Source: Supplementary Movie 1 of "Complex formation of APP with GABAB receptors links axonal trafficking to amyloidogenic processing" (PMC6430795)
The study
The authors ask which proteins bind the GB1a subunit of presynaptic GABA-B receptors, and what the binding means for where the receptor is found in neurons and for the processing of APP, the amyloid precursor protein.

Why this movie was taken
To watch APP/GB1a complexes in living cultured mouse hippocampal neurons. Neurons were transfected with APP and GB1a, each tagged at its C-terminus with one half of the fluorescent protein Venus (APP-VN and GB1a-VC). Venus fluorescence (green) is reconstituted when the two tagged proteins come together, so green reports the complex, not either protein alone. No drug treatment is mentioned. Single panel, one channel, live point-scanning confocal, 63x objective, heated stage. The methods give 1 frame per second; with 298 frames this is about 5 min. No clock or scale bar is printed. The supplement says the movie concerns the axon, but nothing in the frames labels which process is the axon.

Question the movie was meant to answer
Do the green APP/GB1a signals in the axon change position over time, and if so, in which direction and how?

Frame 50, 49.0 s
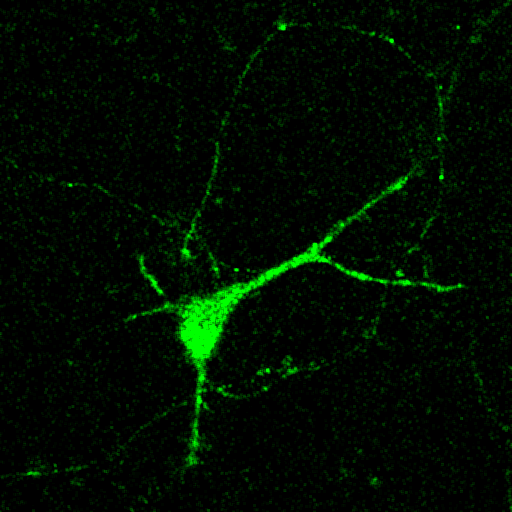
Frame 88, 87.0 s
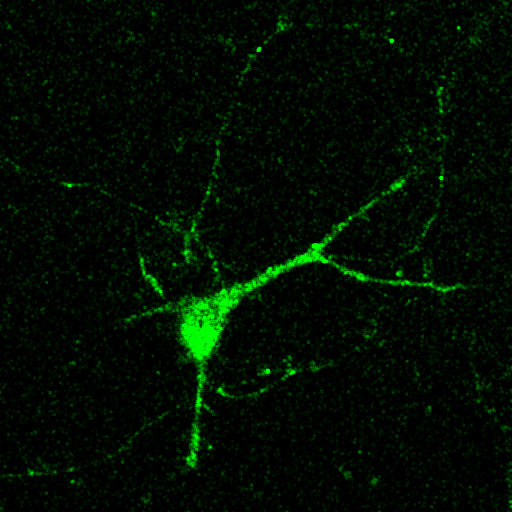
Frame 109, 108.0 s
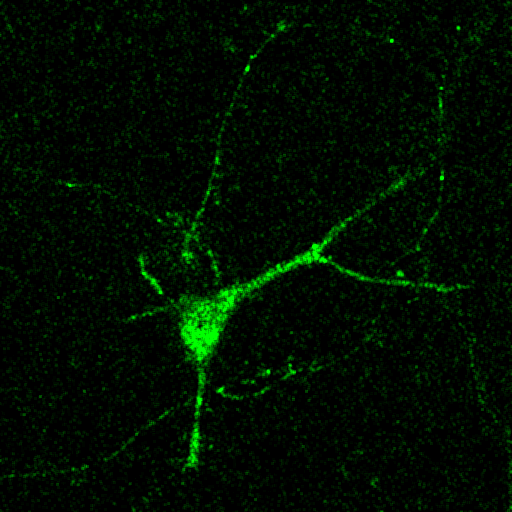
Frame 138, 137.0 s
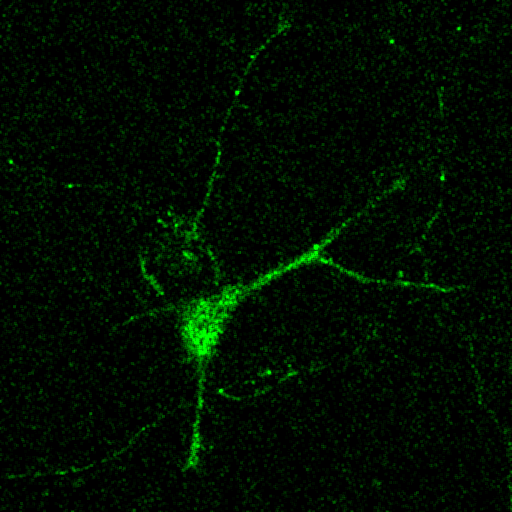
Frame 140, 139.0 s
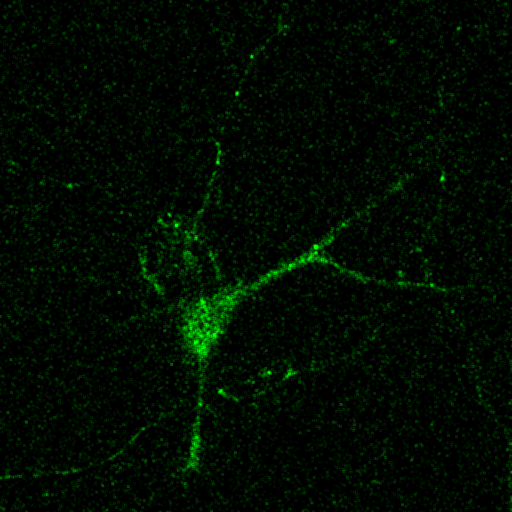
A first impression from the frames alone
One-way traffic may follow a nearly closed circuit that returns to the cell's own soma region. Seen: a pair of puncta leaves the cluster for the primary dendrite (about 36-80 s). A faint punctum then seems to shift along the dendrite's upper edge toward the fork in sampled frames (about 67-150 s) and settles just short of it. A thin thread leaves the fork toward the descending process, and loop carriers go up that process, around the tuft and back to the cluster. Inference: one thin axon could begin near the cluster, run along the dendrite, leave at the fork, loop and end beside its own soma. Every run would then be anterograde. In isolated hippocampal neurons such self-contacts (autapses) are known, but nothing here identifies a synapse. The link along the dendrite is the weak part, because bright dendritic signal hides it.

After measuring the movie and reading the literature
Cargo moves one way around a possible loop
In one neuron, bright protein-complex spots leave a tangle beside the cell body and one travels along the margin of the main dendrite towards its fork, while others come round a thin loop back to the same tangle; no spot was seen crossing the fork, so a single self-returning axon is possible but not shown.

No carrier was seen to cross the dendrite's fork in this movie, and nothing in it marks where the axon begins. The proposed circuit is therefore not established, although the motions behind it are real in this one neuron.

Two spots leave the cluster above the soma around frames 30 to 38 and run down a thin thread to the primary dendrite. One of the two can be followed further, in steps, to about 15 pixels short of the fork. At 17 of 21 sampled times it lies in the outer fifth of the dendrite's width or just outside; at four times the picked peak is deep in the shaft. A thin fibre lying on the dendrite explains most of this, but a vesicle inside the dendrite remains possible.

On the loop and the process feeding it, about six moving segments all run in the same sense, with none opposite. The brightest travels 291 pixels in 272 seconds and stops at a tuft beside the soma. The loop's end is optically continuous with the short process from which the pair departed, though touching and joining cannot be told apart in one plane.

The missing piece is the fork. A static thread leaves it and joins the descending process, but movement on both is no greater than in empty background. Artificial carriers placed there were found every time once their peak reached 80 on the thread or 120 on the lower process, and dimmer ones were missed. So carriers as bright as the pair did not pass in these five minutes; faint ones may have.

Polarity is also open. An axon starting near the cluster makes all these runs anterograde. One starting at the tuft, which lines up with the soma in the early frames, makes them all retrograde. One starting at the fork makes the loop anterograde without any circuit, and a supplementary figure marks an axon that seems to leave a dendrite in just this way.

The paper straightens evidently the same loop in Fig. 5f and labels it anterograde. That figure does not show that the run ends beside the soma. This does not prove the label wrong. The pair and the dendrite run were not found in the figures and passages opened.

Self-contacting axons and dendrite-borne axons in culture are known, as is two-way GB1a transport. What remains new is small: cargo tracks along a possible self-contacting route in one cell. An initial-segment label, EB3 comets and a z-stack with a membrane fill would decide.

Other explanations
(a) Separate neurites sharing a direction by chance or contact (about 35%). For: no bright carrier crosses fork thread or lower descending process; several thin fibres meet at the junction. Against: fork thread and process look continuous.
(b) Axon arising from the dendrite at or near the fork, so the loop is anterograde without any marginal fibre or full circuit, and the edge punctum moves inside the dendrite (about 25%). For: Supplementary Fig. 9 (CSTN-3 neuron) marks an axon that appears to leave a dendrite at a bend; axon-carrying dendrites are known in such cultures; 4 of 21 positions lie deep in the shaft; the punctum slows on joining. Against: 17 of 21 positions are marginal.
(c) One neurite with all runs retrograde (about 13%). For: tuft-to-soma line in f1-33; the long runs on the left and lower-left processes also head for the cell. Against: the authors label the loop anterograde.
(d) Axon of another cell (about 15%, overlaps a). For: the left process enters from off-frame with traffic towards the cluster. Against: no other labelled soma in view.
(e) Fixed spots, drift or focus as the source of the motion: excluded for loop and pair, and very unlikely for the edge track.

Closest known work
Nearest opened: PMC11536041 (passages): in hippocampal cultures, axons can arise from a dendrite and axonal cargo passes through the stem dendrite; same geometry as rival b. It differs in having AIS label and EB3 polarity, and no loop back to the soma. PMC3639172 (passages) and PMC11074418 (passages): self-contacting hippocampal neurons in single-cell culture; no moving cargo in the passages read. PMC3428321 (passages): GB1a-GFP moves both ways in hippocampal axons at similar speeds, so speed cannot assign polarity. PMC6984819, PMC6244208 (abstracts only): axons contacting their own soma or dendrites in cortex. Left as new: only the cargo tracks along this possible self-contacting route in one cell.

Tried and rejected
Against the circuit: no bright carrier on fork thread or lower descending process; 4 of 21 edge positions deep in the shaft; second pair punctum lost on the dendrite; loop carrier ends at the tuft and does not pass into the short process; tuft-to-soma line in early frames fits the opposite polarity; runs on 2 other processes also head to the cell. Limits: the shuffled-frame null was too lenient (empty background beat it), so background lines were used; carriers below peak 80-120 would be missed; the automatic tracker followed dendrite texture for part of f98-128 and f218-228. Lower arc scored 3.27, slightly above background, with no visible track. Drift was rejected as the source of motion.

